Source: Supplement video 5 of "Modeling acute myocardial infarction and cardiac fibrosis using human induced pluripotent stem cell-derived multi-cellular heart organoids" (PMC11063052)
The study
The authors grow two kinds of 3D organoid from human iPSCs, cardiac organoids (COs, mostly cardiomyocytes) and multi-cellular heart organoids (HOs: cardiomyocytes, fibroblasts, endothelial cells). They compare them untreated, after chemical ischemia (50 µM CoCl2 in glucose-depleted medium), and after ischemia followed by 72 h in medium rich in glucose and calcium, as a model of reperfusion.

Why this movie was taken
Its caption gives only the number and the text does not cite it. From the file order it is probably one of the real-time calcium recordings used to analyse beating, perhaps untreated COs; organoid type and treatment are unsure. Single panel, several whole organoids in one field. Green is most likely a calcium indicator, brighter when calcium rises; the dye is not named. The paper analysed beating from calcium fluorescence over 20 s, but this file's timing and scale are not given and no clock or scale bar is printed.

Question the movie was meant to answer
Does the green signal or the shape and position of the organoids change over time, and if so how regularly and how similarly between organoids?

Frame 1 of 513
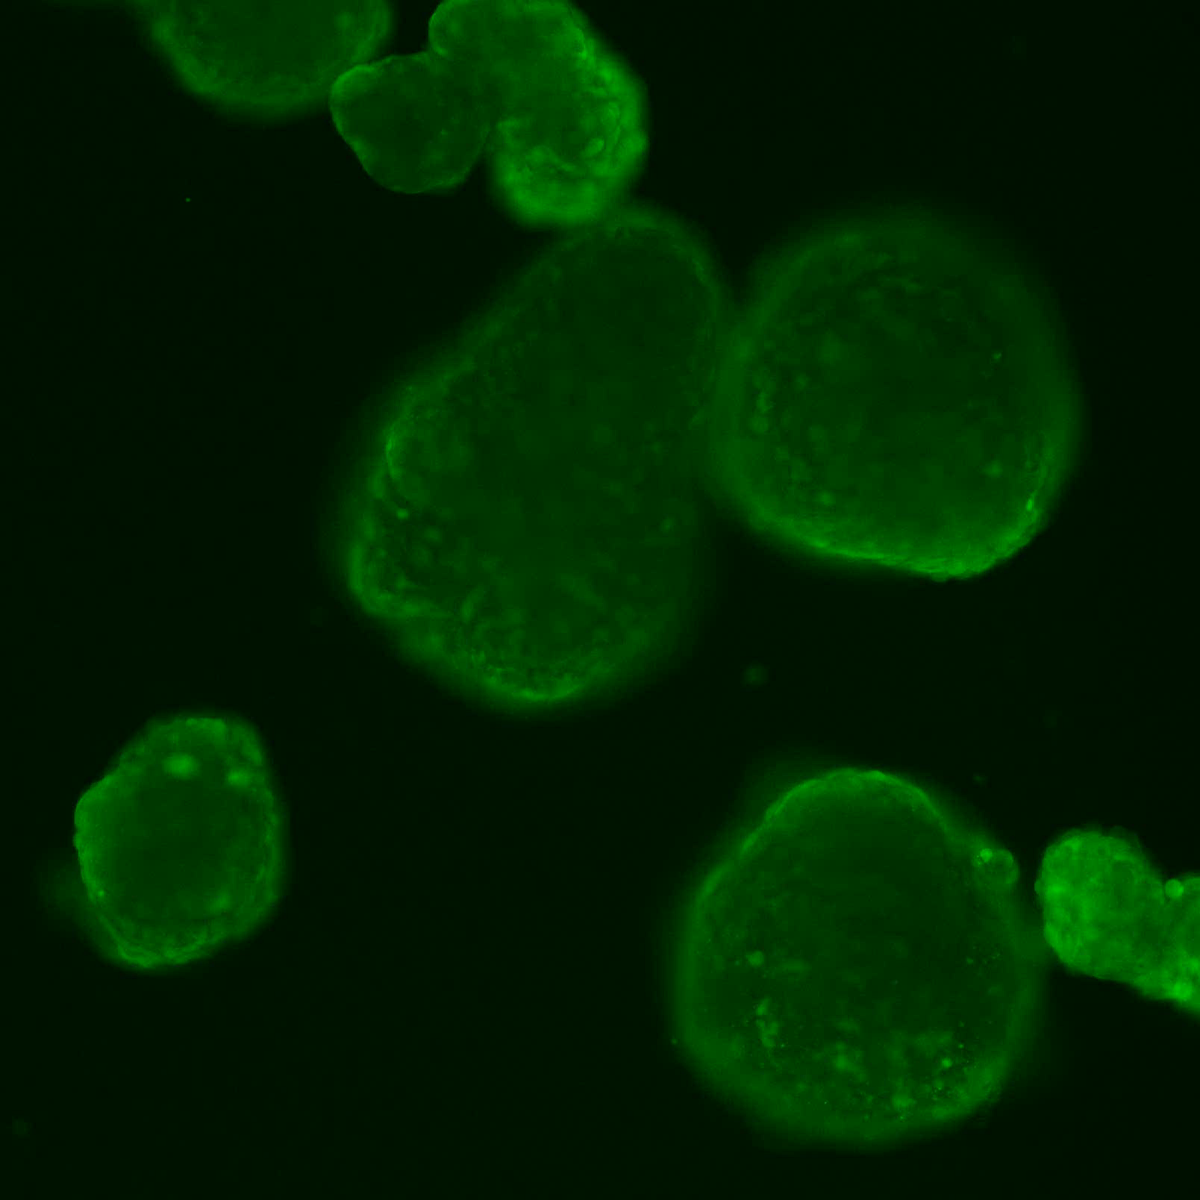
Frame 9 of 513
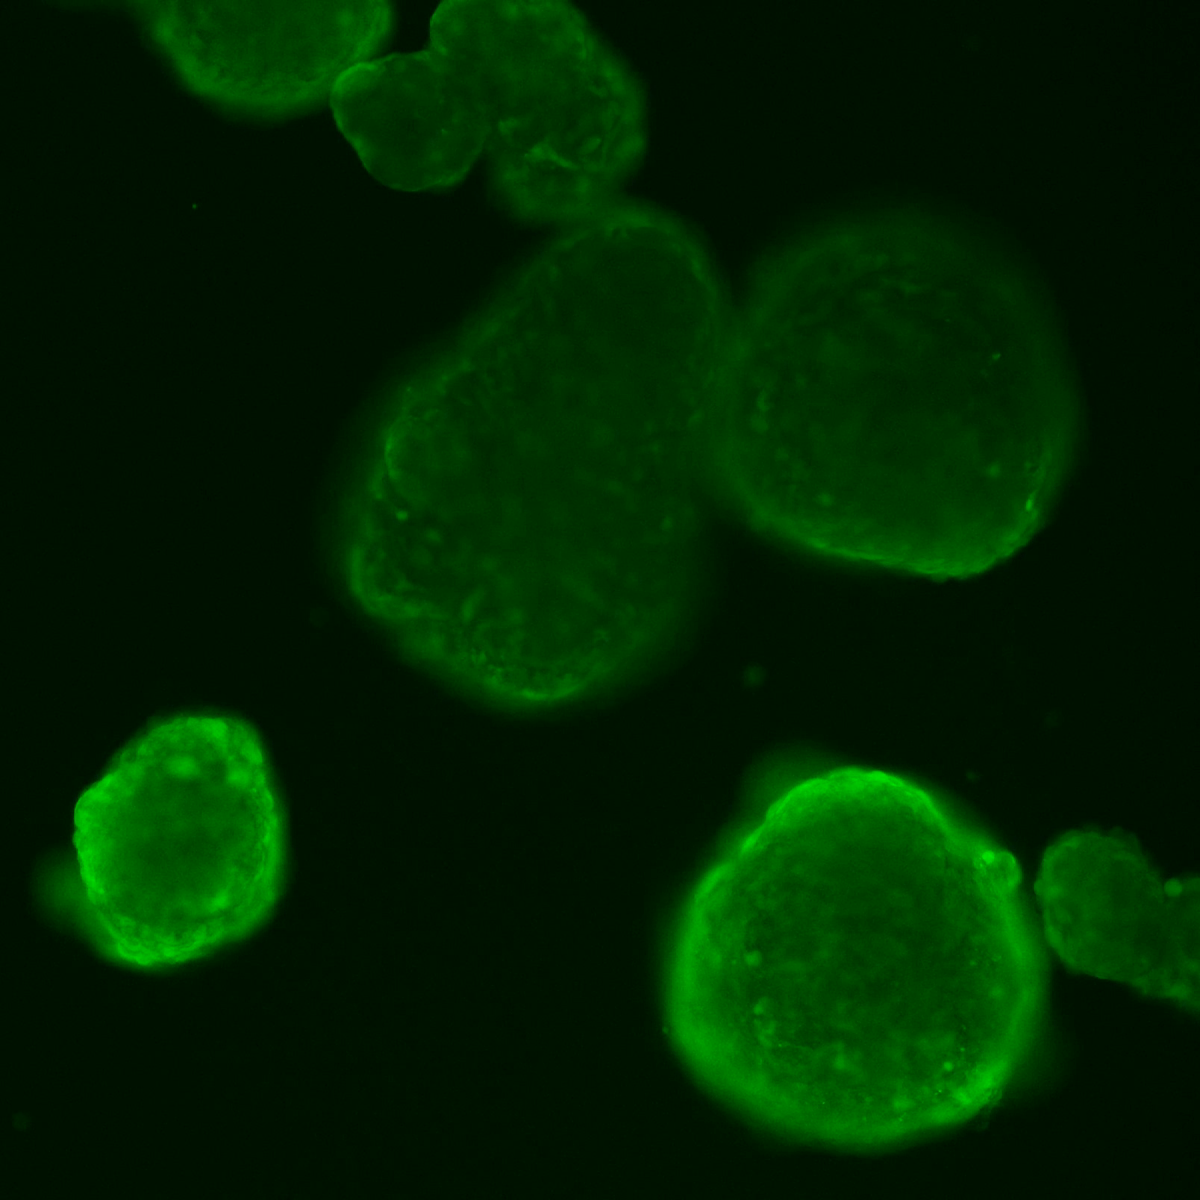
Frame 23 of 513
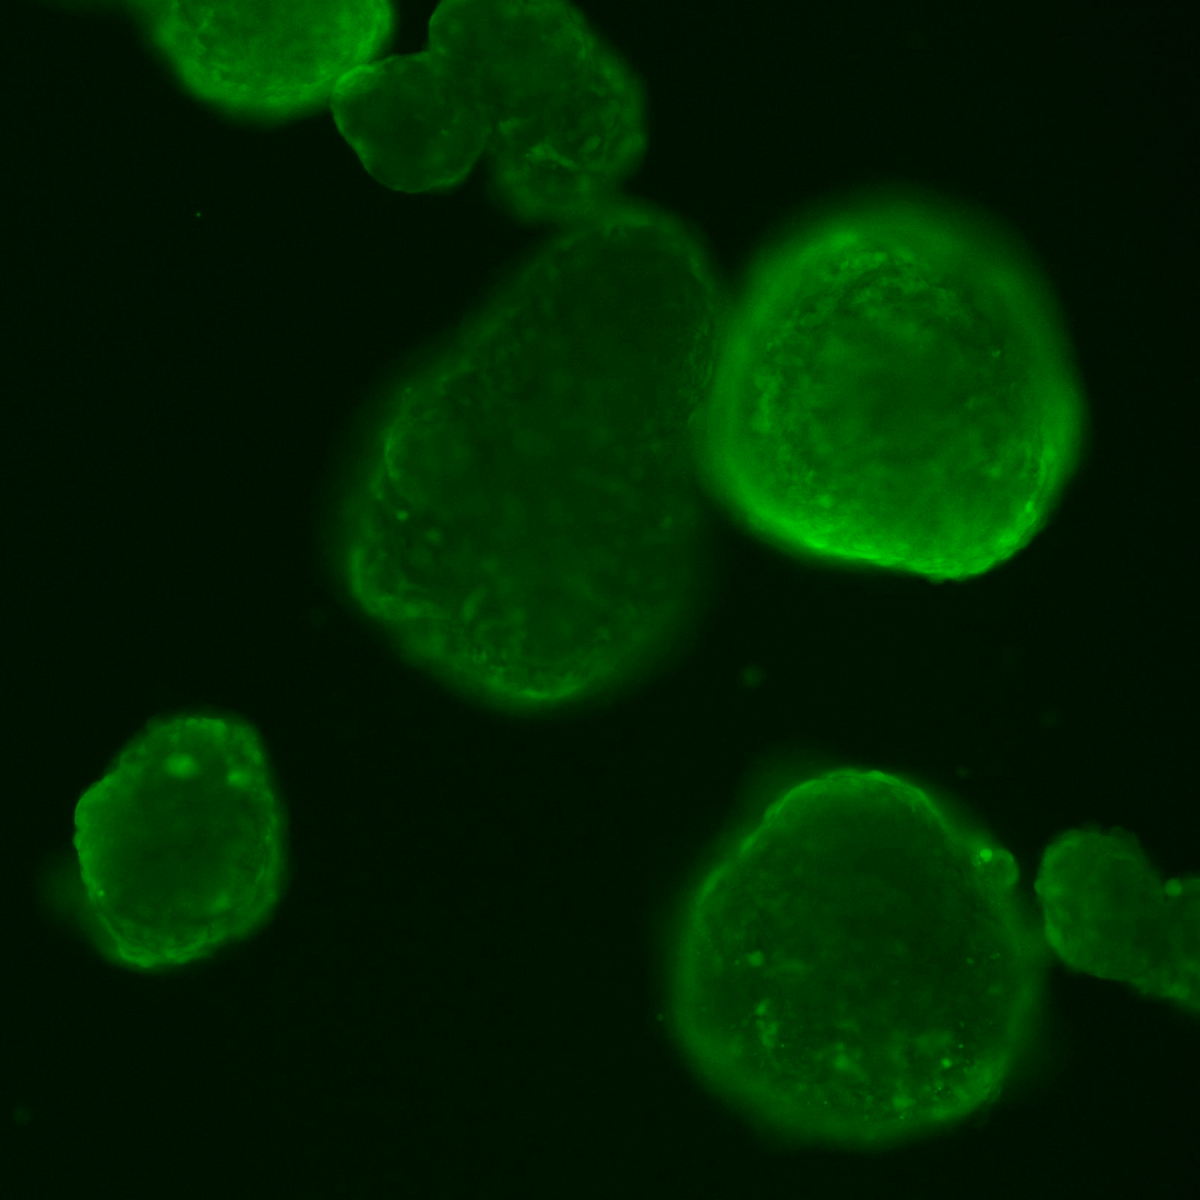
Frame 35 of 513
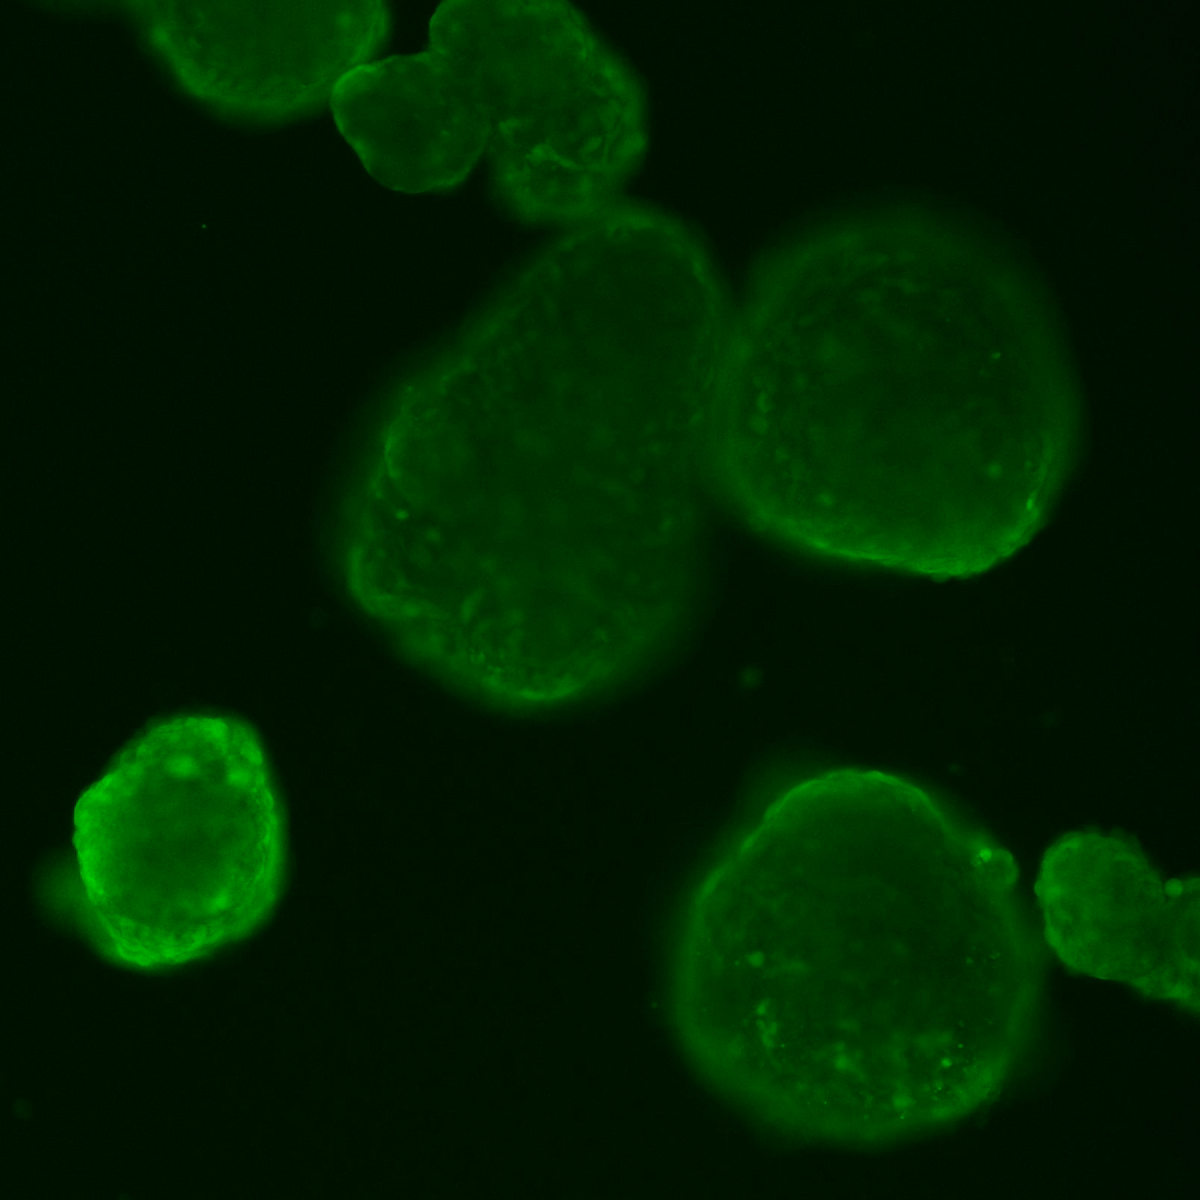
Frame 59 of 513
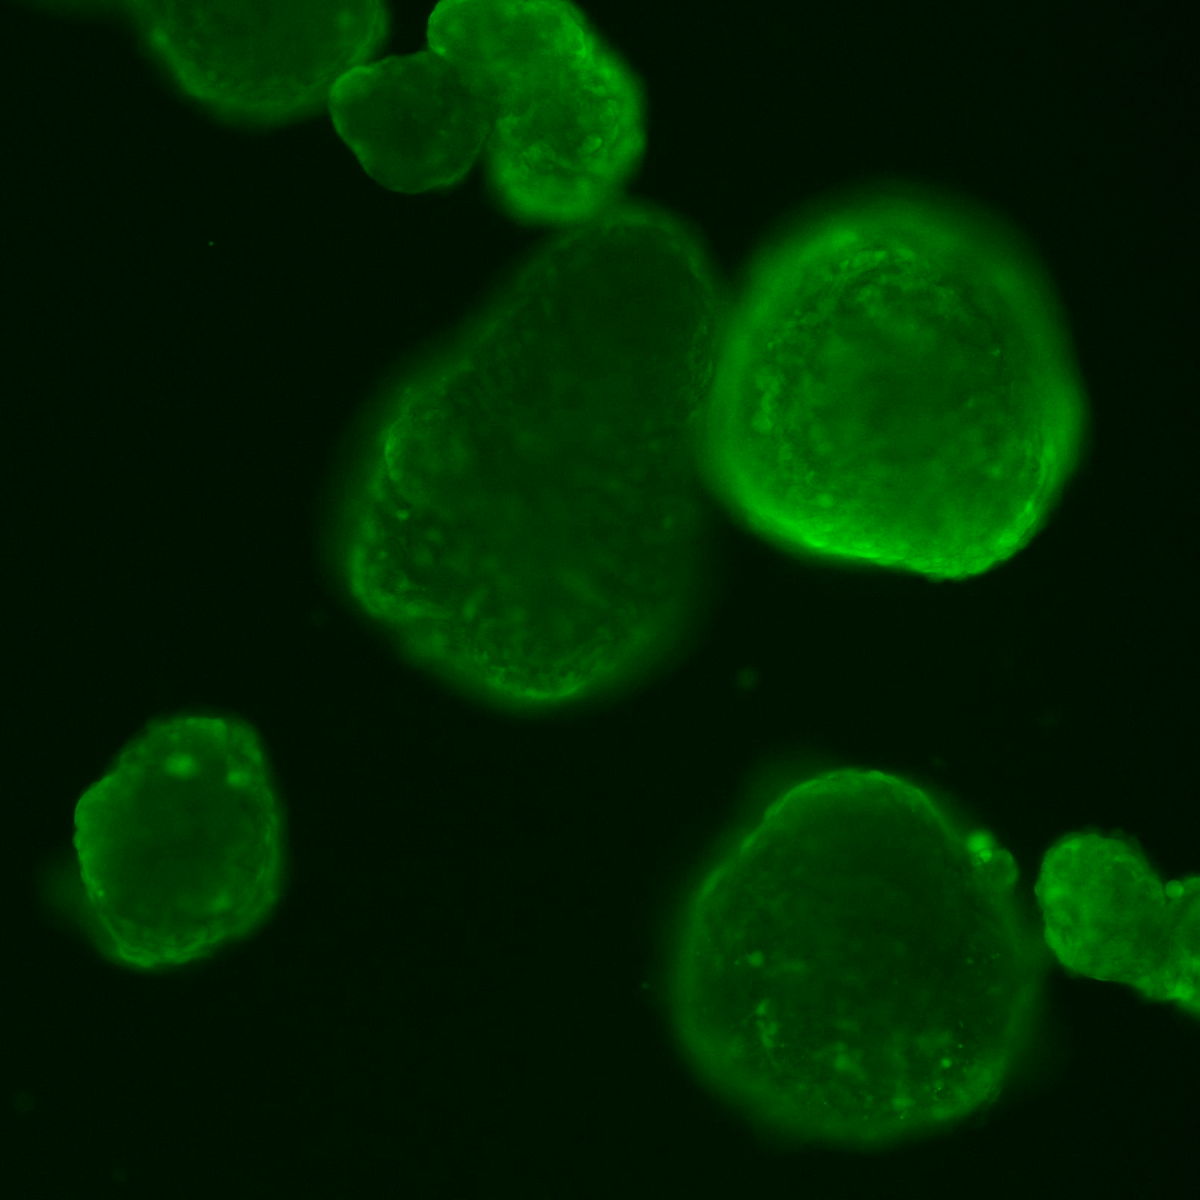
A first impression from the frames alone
Two neighbouring organoids stay phase-locked for the whole movie, the large one firing about 11 frames after the lobed one. Seen: the large organoid fires near 9, 38, 67, 96, 125, 154, 178-184, 212, 240, 269, 298, 324-331, 355, 384, 413, 438-446, 470 and 499. The lobed one precedes it each time its beat is resolved (27, 56, 85, 172, 201, 258, 287, 316, 373, 402, 459), usually by 11 frames. Inference: two free-running pacemakers would need almost identical periods not to drift over about 17 cycles, and the other organoids in the same dish do drift. The lag is longer than either organoid's own spread of two or three frames, so it is not ordinary conduction through one well-coupled tissue. Delayed conduction through poorly coupled cells below the focal plane, or stretch triggering, would fit. The direction is ambiguous: the large one could also lead by 18 frames.

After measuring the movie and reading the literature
Two heart organoids keep pace; coupling unproven
Two neighbouring beating heart organoids kept the same period and a steady delay for all 17 paired beats of one short movie, but two organoids lying well apart in another movie also kept pace for 17 beats, so the match does not show that the neighbours influence each other.

What cannot be tested comes first: the movie has no perturbation, and beat times are known only to two or three frames because 513 file frames hold 167 distinct images. Cause and direction therefore stay open.

The observation itself holds, for one pair in one movie. The large organoid and its lobed neighbour beat 1:1 over 17 of 17 paired beats, with periods of 28.97±0.06 and 28.88±0.12 frames. A single lag of about 10-11 frames fits 15 of 17 beats as stamped and 17 of 17 after partly correcting long holds. That correction was chosen after looking, and the fullest correction makes the two period ranges just fail to overlap. A slow drift of a few frames is not excluded. The field is the untreated cardiac-organoid control.

The inference of coupling is not established. The clearest control went against it. In video 8, two organoids separated by dark background also beat 17:17 without slipping, although their lag wanders a little more. Keeping pace over 17 beats thus needs no visible contact. About ten other close pairs across the movies have different periods, three of them with weak signals, so the main pair is one of about eleven. At the period spread seen here, a match this close is expected in 1-2% of pairs, so finding one among eleven is not remarkable, roughly 10-20% by inference. Regular clocks then keep the lag steady unaided; three other organoids in the field are that regular, two are not.

The direction of the calcium rise also disfavours simple conduction from the lobed organoid. The facing side of the large organoid is behind its far side in 14 of 14 beats, and the middle, clear of the neighbour's light, in 13 of 14. A slower rise on that side could mimic this. For the reverse direction the evidence is weak, 11 of 13. No movement of the large organoid's edge was measured in the first frames after the lobed one fired. Weak mutual entrainment, or a bridge below focus, remains possible.

Checking the report exposed an error of mine: regions in video 11 had been misplaced, and the match claimed there is withdrawn.

The paper reports only per-organoid beating and, in Fig. 7, array recordings. Locking of two cardiac spheroids is known, with the unlocked state shown beforehand, as is delayed conduction between fused spheroids.

Verdict: a real steady offset in one pair, most simply two similar clocks; coupling possible, not shown.

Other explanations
1. Mutual weak entrainment (~18%). For: proximity, steady lag, allows foci away from contact. Against: no phase resetting resolved; separated pair does nearly the same.

2. Lobed drives large by delayed conduction (~8%). For: fixed lag; blurred bridge of light at y 920-960 (dark gap above). Against: the facing side of the large organoid lags in 14 of 14; ~0.4 s is about four times the 102 ms across a fibroblast spheroid. A hidden bridge entering the far side is not excluded.

3. Large drives lobed with ~18 frames delay (~4%). Against: facing side of the lobed one lags, but only 11 of 13 and weakly. Its right part leaves the frame.

4. Stretch triggering (~4%). Against: in the first 6 frames after a lobed beat the large organoid's edge shifts no more than 0.11 px, against 1.7 px with its own beat. Larger later shifts (0.25-1.05 px) coincide with its own beat. A sub-resolution pull is possible.

5. Playback artefact (<2%): distorts beat times but would not give two organoids a period that the others lack.

6. Light spill (<2%): steps in the large organoid at lobed onsets are about 1-2 grey levels of 28-45, and mostly its own decay.

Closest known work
PMC8313529 (opened), nearest: two human cardiac spheroids without direct contact beat independently (0.86 and 1.54 Hz), then synchronise when both are compressed. Same: locking of two spheroids. Differs: imposed compression, and an unlocked state shown before.

PMC5929561 (opened): fused cardiomyocyte spheroids conduct within 20 ms; a fibroblast spheroid adds 102±27 ms. Same: delay between spheroids. Differs: stimulated, fused, shorter delay.

PMC3123623 (opened): cardiomyocytes joined by fibroblasts, ms delays, synchrony sometimes lost.

PMC8178324, PMC517946: abstracts only.

Left as new: only a constant offset of about 0.36 cycle in one unperturbed pair, with no proof of coupling.

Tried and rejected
My earlier reading of video 11 used misplaced regions: the claimed match between two organoids there is withdrawn. Redrawn regions show two beating neighbours at 20.3 and 18.7 frames, and three organoids with almost no signal of their own. Cycle-by-cycle interval co-variation: unusable, shared timestamp error. Bead between the pair as relay: follows the large organoid's beats, no intermediate timing. The rise gradient may be later onset or slower kinetics: both rise and decay are later, which fits either. In the lobed organoid the decay difference (0.088) exceeds the rise difference (0.017), which points to kinetics or stray light, so its direction is weak evidence. A perpendicular split of the large organoid is also graded, as expected for an oblique direction. The mid-left organoid matches mid-top's period but with a swing of only 3.8 vs 41, probably spill, so not counted.

